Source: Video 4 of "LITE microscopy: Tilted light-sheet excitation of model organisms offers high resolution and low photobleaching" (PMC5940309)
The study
The authors build LITE, a microscope in which a tilted sheet of laser light illuminates the focal plane of a high-NA, coverslip-based objective, and try it on several living model organisms, including worm, fly, plant, fungus and human cells.

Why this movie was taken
It is the Drosophila melanogaster example. Embryos expressing Axin:GFP (UAS-Axin:GFP, with the maternal alpha-tubulin GAL4 driver stock) were collected 3–5 h after egg laying, dechorionated, chosen at pre- or early germband extension, and mounted on a coverslip under halocarbon oil. Single greyscale panel: brightness is GFP fluorescence (488 nm excitation). The paper's still images are maximum projections of z-series; the movie probably is too. The printed labels give cumulative camera exposures (21 to 19593) and time, read as minutes:seconds (00:00 to 123:01). The first label suggests 21 planes per time point (inferred). Movie frames average about 8 s apart, but only about half are distinct. Scale bar 50 µm. Embryo orientation is not stated.

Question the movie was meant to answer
Where is the Axin:GFP signal, how do it and the embryo change over about two hours, and what happens to brightness and development under continuous illumination?

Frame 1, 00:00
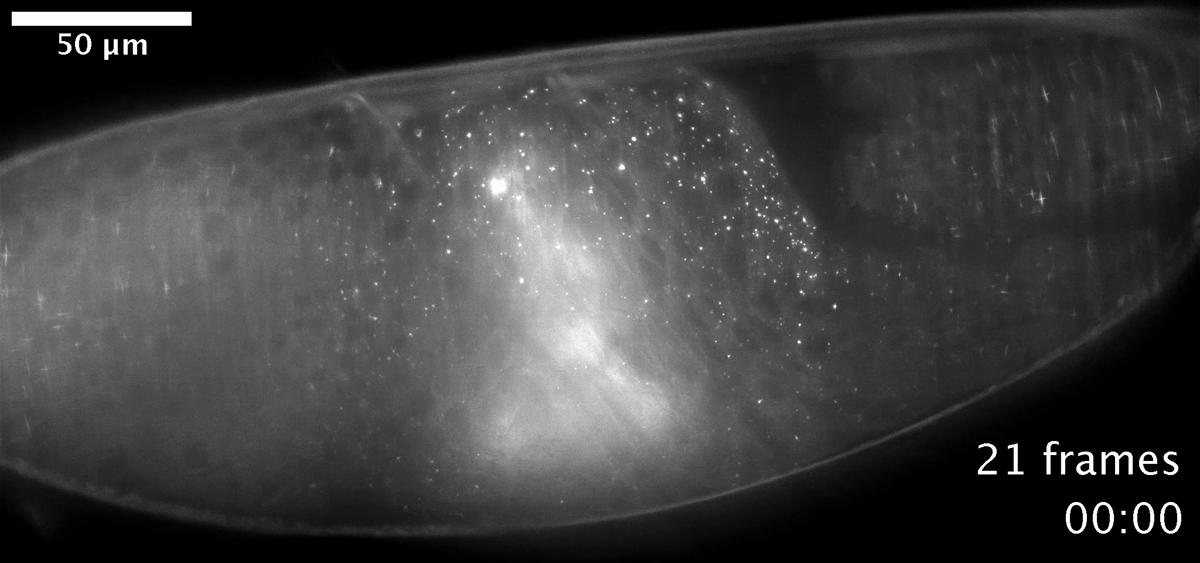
This is a living fly embryo, selected around the onset of germband extension, when the epithelial sheet around the yolk folds and its trunk lengthens as cells intercalate. Its cells carry Axin:GFP, made through a maternal GAL4 driver. Axin is the scaffold of the destruction complex: with APC, GSK3 and CK1, it marks β-catenin (Armadillo in flies) for degradation. In other work, Wnt/Wingless signalling recruits Axin to the membrane and β-catenin is spared, while Axin molecules can polymerise through their DIX domains into visible puncta, especially when overexpressed.

Here Axin:GFP forms many discrete puncta over a weaker cytoplasmic haze, consistent with such assemblies, though β-catenin activity is not reported. Sharp puncta are densest across the mid-embryo and along the curved tissue edge beside a dark gap, probably a fold or space between tissues. Toward both ends spots are smeared into streaks, so their distribution may partly reflect where the sheet is thin. The oblique line near one surface reaches the envelope, so it may be a crease in that envelope rather than a tissue furrow. The broad central glow is probably yolk autofluorescence plus deeper blurred signal, not necessarily concentrated Axin.

The movie tests whether the puncta persist and morphogenesis continues under two hours of repeated exposure.

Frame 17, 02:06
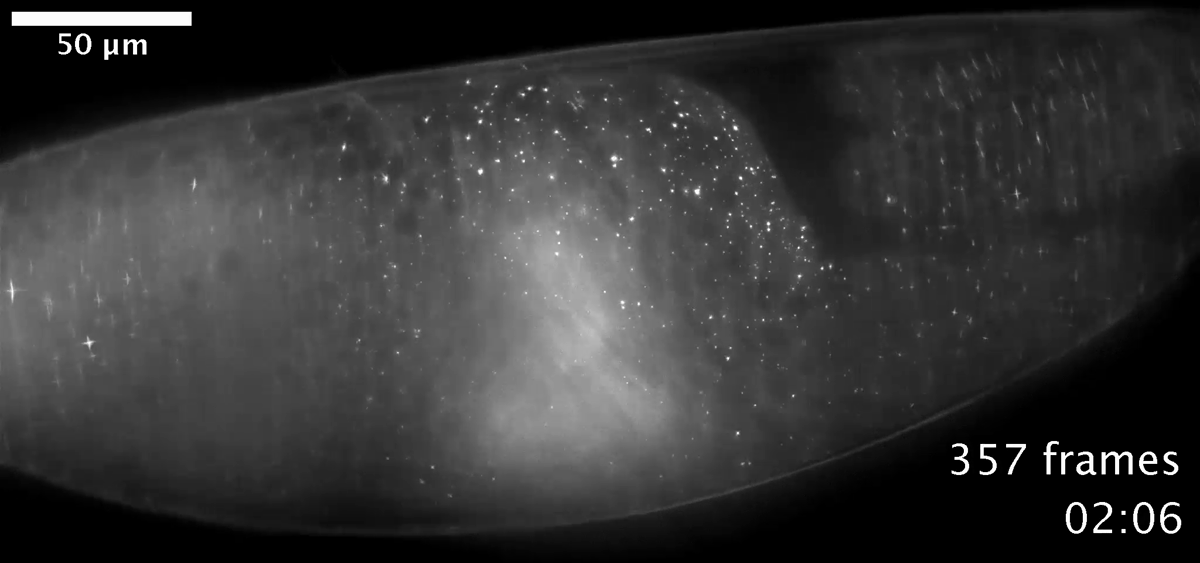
The embryo's Axin assemblies persist through these first two minutes while the diffuse light around them fades. Puncta stay sharp and numerous in the mid-embryo and along the gap. The central glow falls by about a fifth, fastest in the first minute, but diffuse signal in the head, flank, fold and germband falls too, by roughly 11–19%. Bleaching of yolk autofluorescence and of soluble Axin:GFP probably both contribute. The one large, intense body is gone within about 15 seconds. It may have bleached or left the imaged volume, and probably was not a typical Axin assembly.

About two-thirds of mid-embryo puncta can be matched after 16 seconds, half after 30 seconds and a third after two minutes. The assemblies therefore probably drift within the cytoplasm or through the imaged depth rather than vanishing. Fusion or disassembly cannot be told from this sampling.

The germband, if the tissue beyond the gap is its tip, is already on the move. Its cells slide about 3–4 µm headward, well over 1 µm/min, although the outline of the gap hardly changes. Trunk extension has therefore begun before the front itself visibly advances.

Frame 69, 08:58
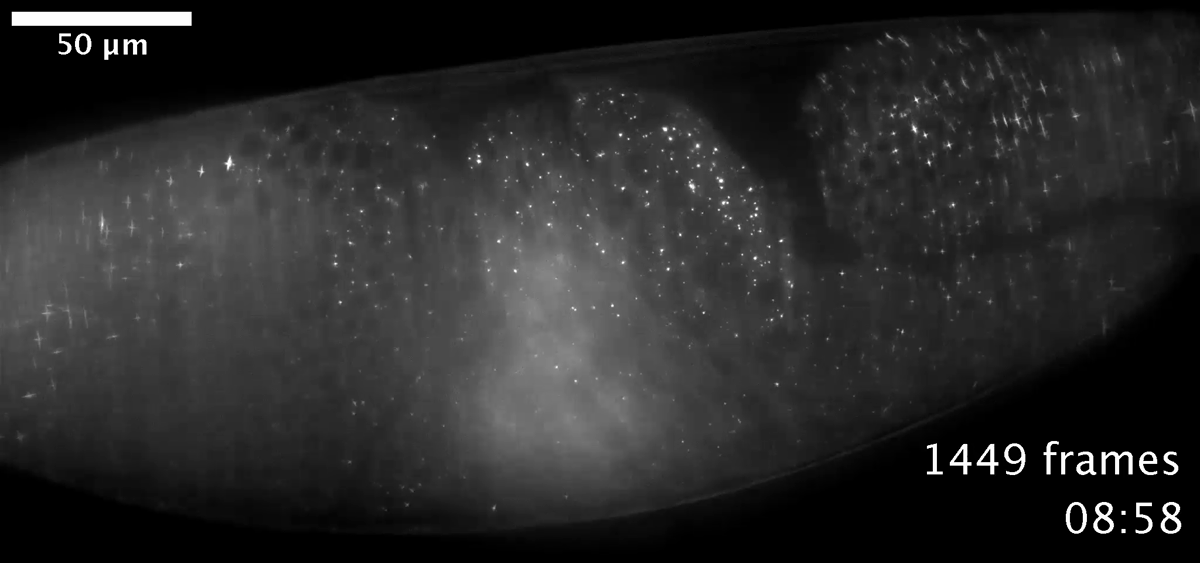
The embryo is now visibly reshaping. The tissue lobe beyond the gap rounds up into a sharply bounded mass and its front advances roughly 8 µm toward mid-embryo, while the facing edge recedes by a similar amount, so the gap shifts rather than closes. A dark cleft also lengthens beneath the lobe toward that end of the embryo, separating it from the underlying tissue. This fits a germband tip curling over the dorsal side and pushing forward as trunk cells intercalate, though orientation is inferred.

In the last few minutes, notches deepen in the surface ahead of the gap, dividing the mid-embryo into lobes. They could be the cephalic furrow and dorsal transverse folds.

Axin puncta persist and become more conspicuous in the advancing lobe, probably because cells move into the imaged volume, although new assembly is possible. Dark, rounded areas within cells there are probably nuclei with little Axin:GFP. The central glow keeps fading, consistent with continued bleaching, without halting movement.

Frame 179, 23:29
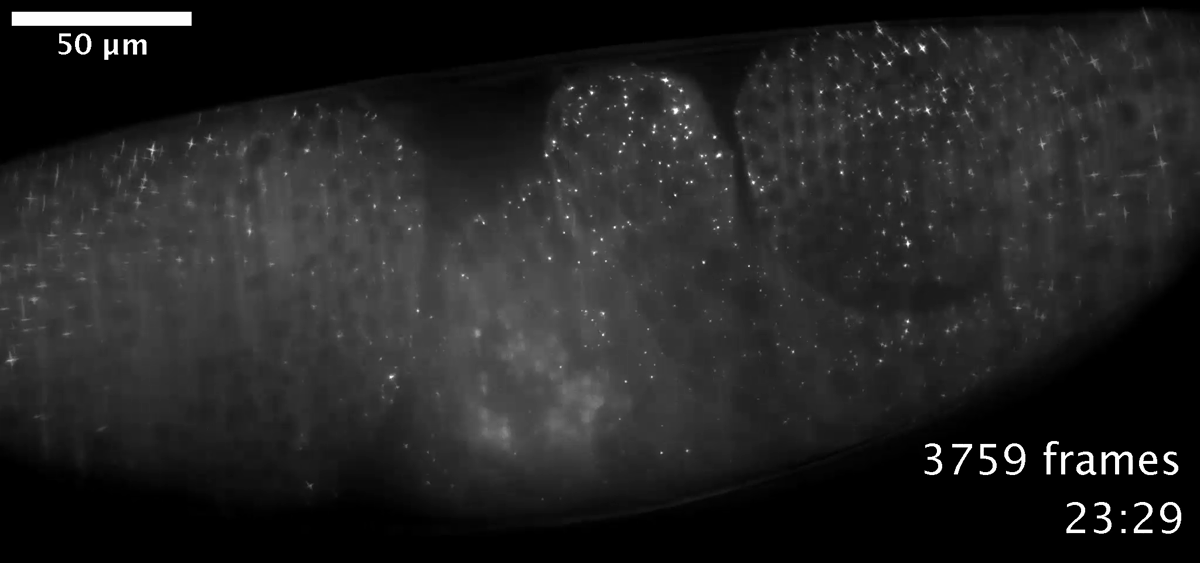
The germband, if the advancing lobe is its tip, keeps extending under the laser: its front gains roughly 20 µm, about 1.4 µm/min. Cells behind it travel farther, about 25 µm, peaking near 2 µm/min at 15–18 minutes. They are probably crowding toward the tip or rolling over it. The lobe also broadens down the flank, so the cleft beneath it becomes a deep curve; the embryo may be rolling slightly. The gap ahead shrinks to a slit because the facing mid-embryo fold yields far less than the front advances. That fold narrows into an upright column, probably compressed by the germband, although its own cells may also be folding actively.

On the fold's far side, the small lobe between two notches sinks, so that by about 13 minutes they join in one wide opening, about 40 µm across by 20 minutes and bordered by a sharp head-side edge. This strengthens the cephalic furrow interpretation but does not prove it. Head cells meanwhile slide headward, about 6 µm beside the notch and up to 15 µm farther forward.

The central glow resolves into rounded bodies before dimming, supporting yolk granules as its source. Cytoplasmic Axin:GFP has stopped falling in germband and tail and begins to recover. Axin puncta persist, becoming moderately denser at the fold's crest, probably as tissue is gathered there.

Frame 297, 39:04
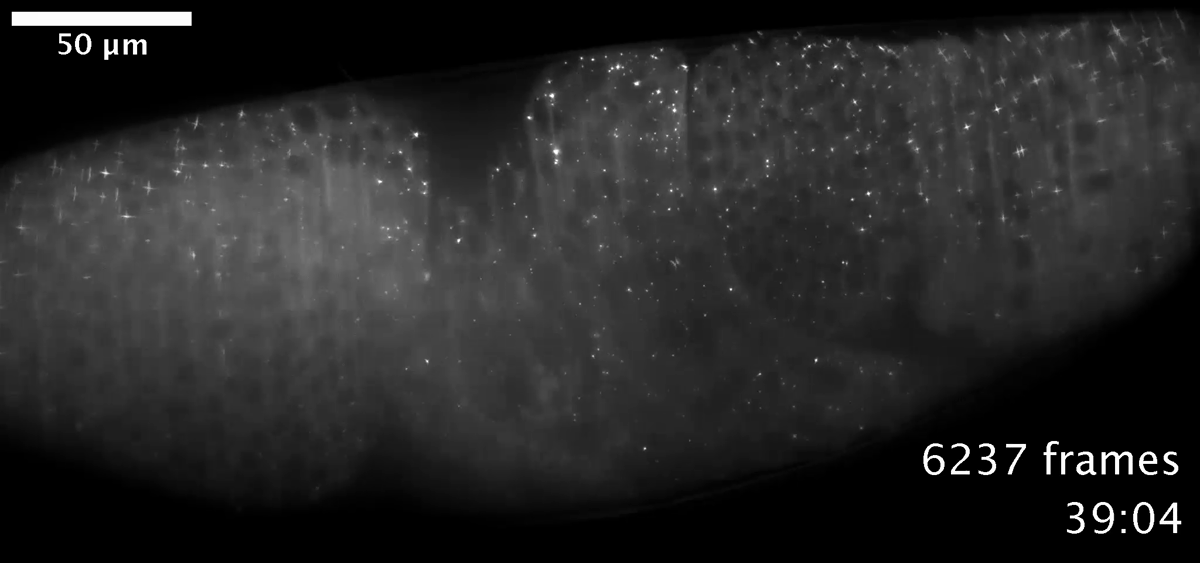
The germband continues to extend but has slowed. Its cells slide about 19 µm headward in 15 minutes, roughly 1.25 µm/min compared with 1.7 before, while its front gains about 12 µm. In other fly embryos, rapid extension lasts about 30 minutes and gives way to a slower phase (PMC11081494); resistance from the fold ahead could also contribute, and light damage cannot be excluded. The slit has closed at the surface to a thin line, so germband and fold now press against each other along a straight interface.

The fold shifts about 5 µm toward the head, and the notch beyond it narrows by roughly a quarter. Part of that narrowing comes from the head edge, which bulges a few µm trunkward from about 37 minutes. Head cells farther forward still slide headward by 4–15 µm, so the head is not a fixed wall. The notch floor brightens and dims again around 34 minutes. Rounded cells with dark, probably nuclear, centres appear along it.

The yolk's bright bodies disperse and fade, while haze in the nearby head brightens by about a third. The extending germband may be pushing yolk headward. Cytoplasm in germband and tail brightens too, so Axin:GFP itself is probably accumulating; with this kind of maternal driver its level rises through stages 9–11 in other embryos (PMC5912785). Axin puncta persist at the fold crest and along the germband surface.

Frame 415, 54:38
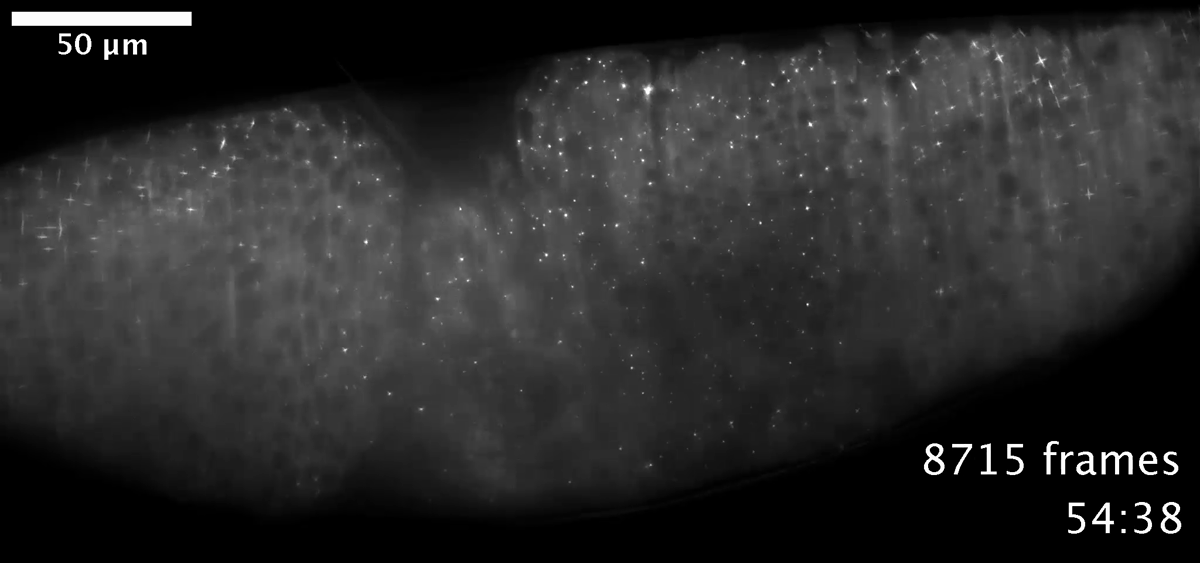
The germband keeps extending until it begins to stop late in this interval. Its cells slide a further 14–18 µm headward, still at about 1.2 µm/min until roughly 47 minutes, then at about half that. The interface with the fold moves less, about 7–10 µm, and the fold narrows to about 38 µm, so germband tissue probably crowds against it. The same tissue slides a similar distance down the flank, so the embryo may be rolling. Late extension, compression against the fold and light damage could all explain the braking.

The head and notch now move to and fro. The head margin swings about 5–7 µm every five minutes or so. The notch floor brightens and lifts near 44, 48 and 54–55 minutes, usually as the head edge withdraws. Yolk probably surges back and forth beneath this thin tissue, although contraction of the head epithelium or cells moving through the imaged depth could contribute. On the lower flank, tissue slides tailward by about 8 µm, opposite to the germband above it.

From about 49 minutes the germband surface behind its tip becomes scalloped, and the cleft beneath it shortens to a dark wedge. Early segmental grooves, cell rounding or local buckling could explain the scalloping. Head cells with dark, probably nuclear, centres become clearer, while Axin puncta remain numerous and sharp, especially in the fold.

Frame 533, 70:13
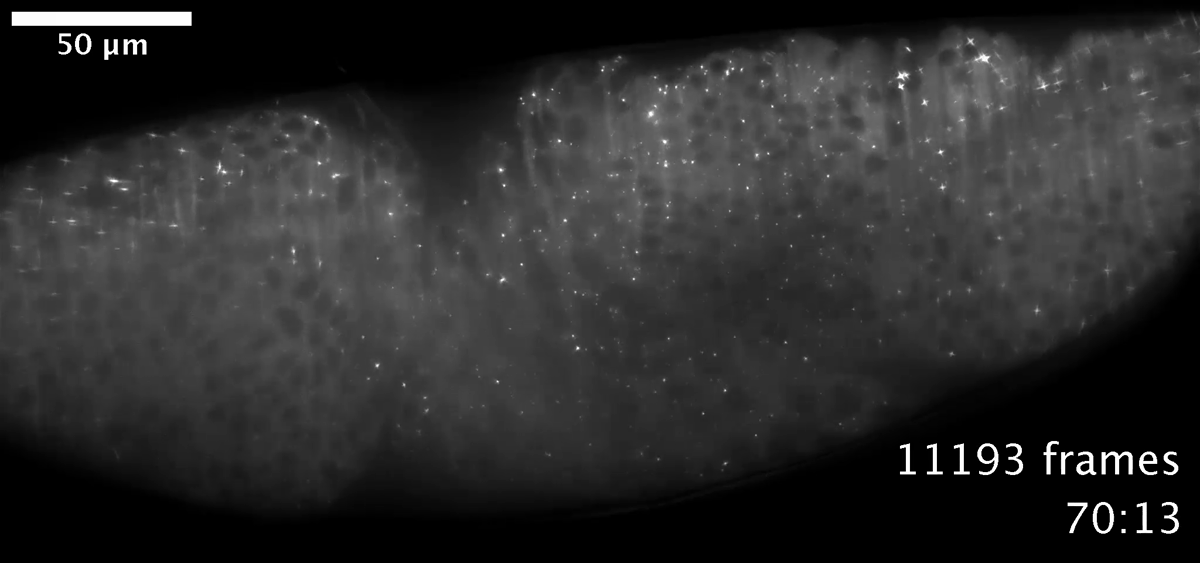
Germband extension along the upper side has stalled: its cells shift headward by less than 1 µm, after 14–18 µm in the previous interval. A plateau fits the end of the slow phase in other fly embryos, but a light-induced arrest would look similar. Tissue elsewhere still moves, so the embryo has not simply stopped. On the lower flank a sheet with large, rounded dark areas keeps sliding tailward, by roughly 10–20 µm depending on position. These are larger than the dark, probably nuclear, areas of the germband. The sheet may be amnioserosa, which in other embryos flattens and elongates during germband extension (PMC9574642), but no marker identifies it.

Around the notch the push partly reverses. The head edge keeps swinging, but on balance advances about 3–5 µm toward the trunk, while a lip of tissue spreads along the fold's side, turning the notch into a narrow V. Its floor sinks until about 65 minutes, then partly refills, again fitting thin tissue over shifting yolk. Relaxing compression or head morphogenesis could move the head edge.

The germband surface remains scalloped, but the bumps change too irregularly to confirm segmental grooves. Dark, probably nuclear, areas become clearer in head and tail flanks. In trunk and tail the surrounding cytoplasm has brightened, so accumulating Axin:GFP probably adds contrast, together with cells entering the imaged volume. Axin puncta persist, though fewer mark the fold's crest.

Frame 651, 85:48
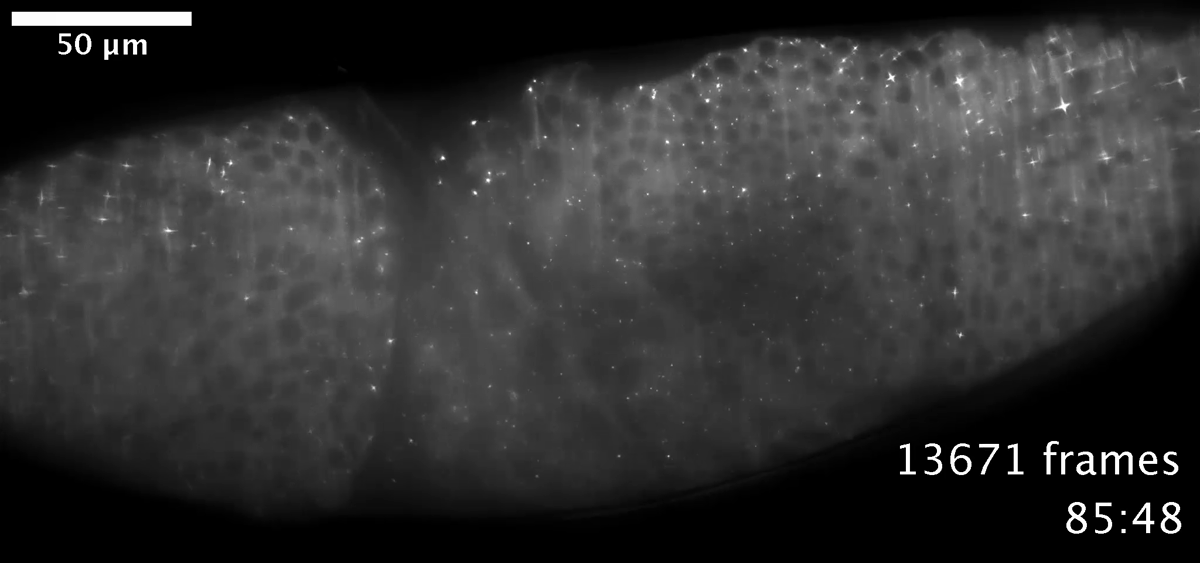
The embryo is deepening the boundary between head and trunk while the germband itself stays almost still. From about 75 minutes the head's trunk-facing margin rounds, retreats about 5 µm and sharpens, until a continuous groove runs from the notch down to the opposite surface. A groove crossing the whole flank is the strongest support yet for a cephalic furrow. Continued, patterned reshaping also argues against a general light-induced arrest. The tailward slide of the lower flank ends by about 74 minutes and then reverses slightly.

The lip beside the fold creeps roughly 7–8 µm headward, carrying scattered Axin puncta into the notch. Small cells with crisp nuclear areas, like those of the germband, now reach 10–15 µm ahead of the earlier interface, although tissue just behind has moved only about 3 µm. They may be unrolling from the interface or entering the imaged volume. Meanwhile the fold loses height where it meets the germband, so it is probably unfolding or thinning into this sheet. That tissue may be amnioserosa, which in other embryos flattens between head and extended germband, but no marker identifies it.

Dark nuclear areas become sharper in head, germband and tail flanks, ringed by fluorescent cytoplasm. Germband and tail cytoplasm is now about twice as bright as at its early minimum, so soluble Axin:GFP is probably made faster than it bleaches. Puncta stay bright near the head and tail surfaces, but grow sparser in the former fold, possibly as its tissue spreads.

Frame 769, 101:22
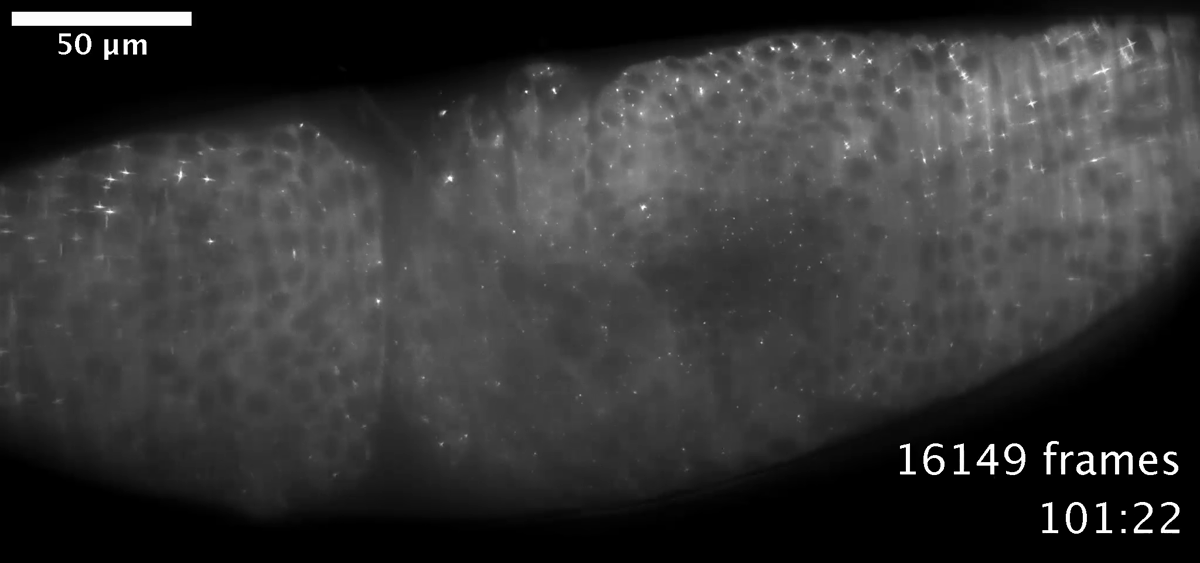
The embryo is now refining boundaries rather than lengthening: germband tissue moves only 1–2 µm, continuing the plateau. From about 93 minutes its tip becomes a smooth, rounded shoulder, set off by a sharpening cleft from a small mound of cells at the fold's crest. That fold has therefore not simply flattened into a sheet, as I suggested.

The head margin straightens and recedes another 3–4 µm, while trunk tissue comes up against it along much of the flank. The groove follows the head and narrows only slightly, to about 4–5 µm, but stays continuous. In other fly embryos the cephalic furrow persists for about 90 minutes before retracting (PMC12527943). A groove this late is therefore near or beyond the usual limit; a cool room, a later head–trunk groove or a furrow persisting abnormally could explain it.

At the tail, a dark slit opens just beneath the surface from about 95 minutes. It may be the start of an indentation, though its identity is unclear.

The germband surface loses much of its scalloping, which favours temporary cell rounding or buckling over segmental grooves. Axin puncta remain sharp near the head and germband surfaces and scattered in the lip, while brightening cytoplasm outlines the dark nuclear areas.

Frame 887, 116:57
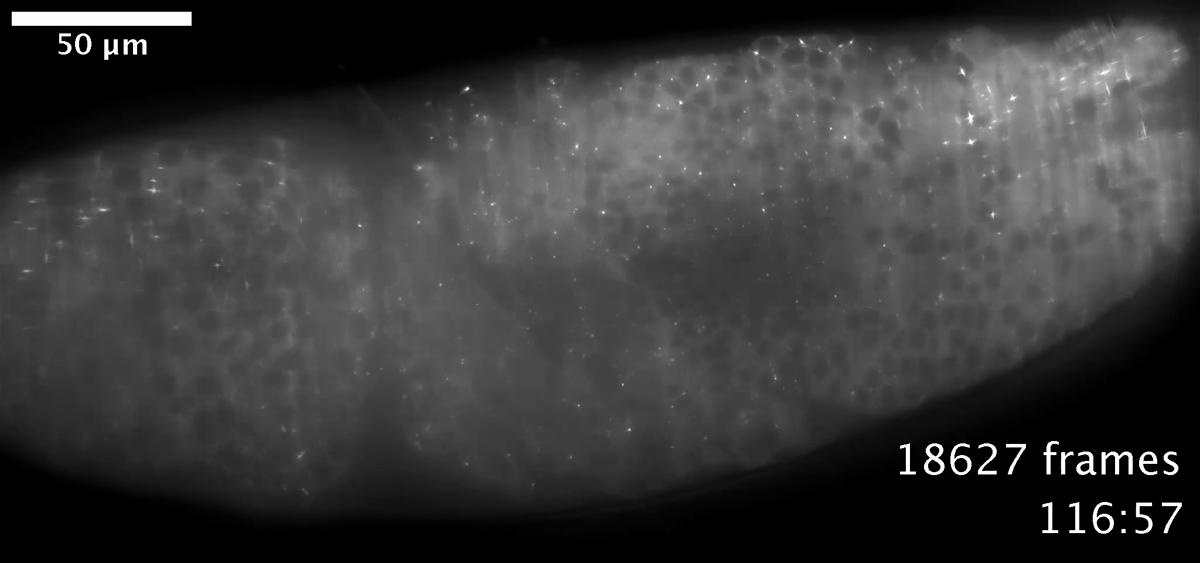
The embryo keeps remodelling its boundaries, but those that had sharpened now soften. The head margin stays crisp until about 107 minutes, then rounds away from the trunk and blurs. The groove can still be followed at 112 minutes, then becomes a broad, hazy trough. The cleft at the germband tip also fades by about 112 minutes, without a clear advance or retreat of the front. Tissue beside the groove slides about 10 µm down the flank as it blurs, so it is probably turning out of the sharply imaged depth. Furrow opening could contribute.

At the tail, the dark slit widens into an indentation beneath a protruding surface lobe, so shape change is still under way there. The germband surface becomes bumpy again, with larger, rounded cells around dark centres, supporting recurrent cell rounding, perhaps before division, over stable segmental grooves.

Axin puncta remain sharp over the trunk and cluster near the tail, but fewer stand out in the head as its cells blur. Bleaching or depth could explain that without Axin disassembly. Cytoplasmic Axin:GFP does not dim alongside them: in germband and tail it holds or rises slightly.

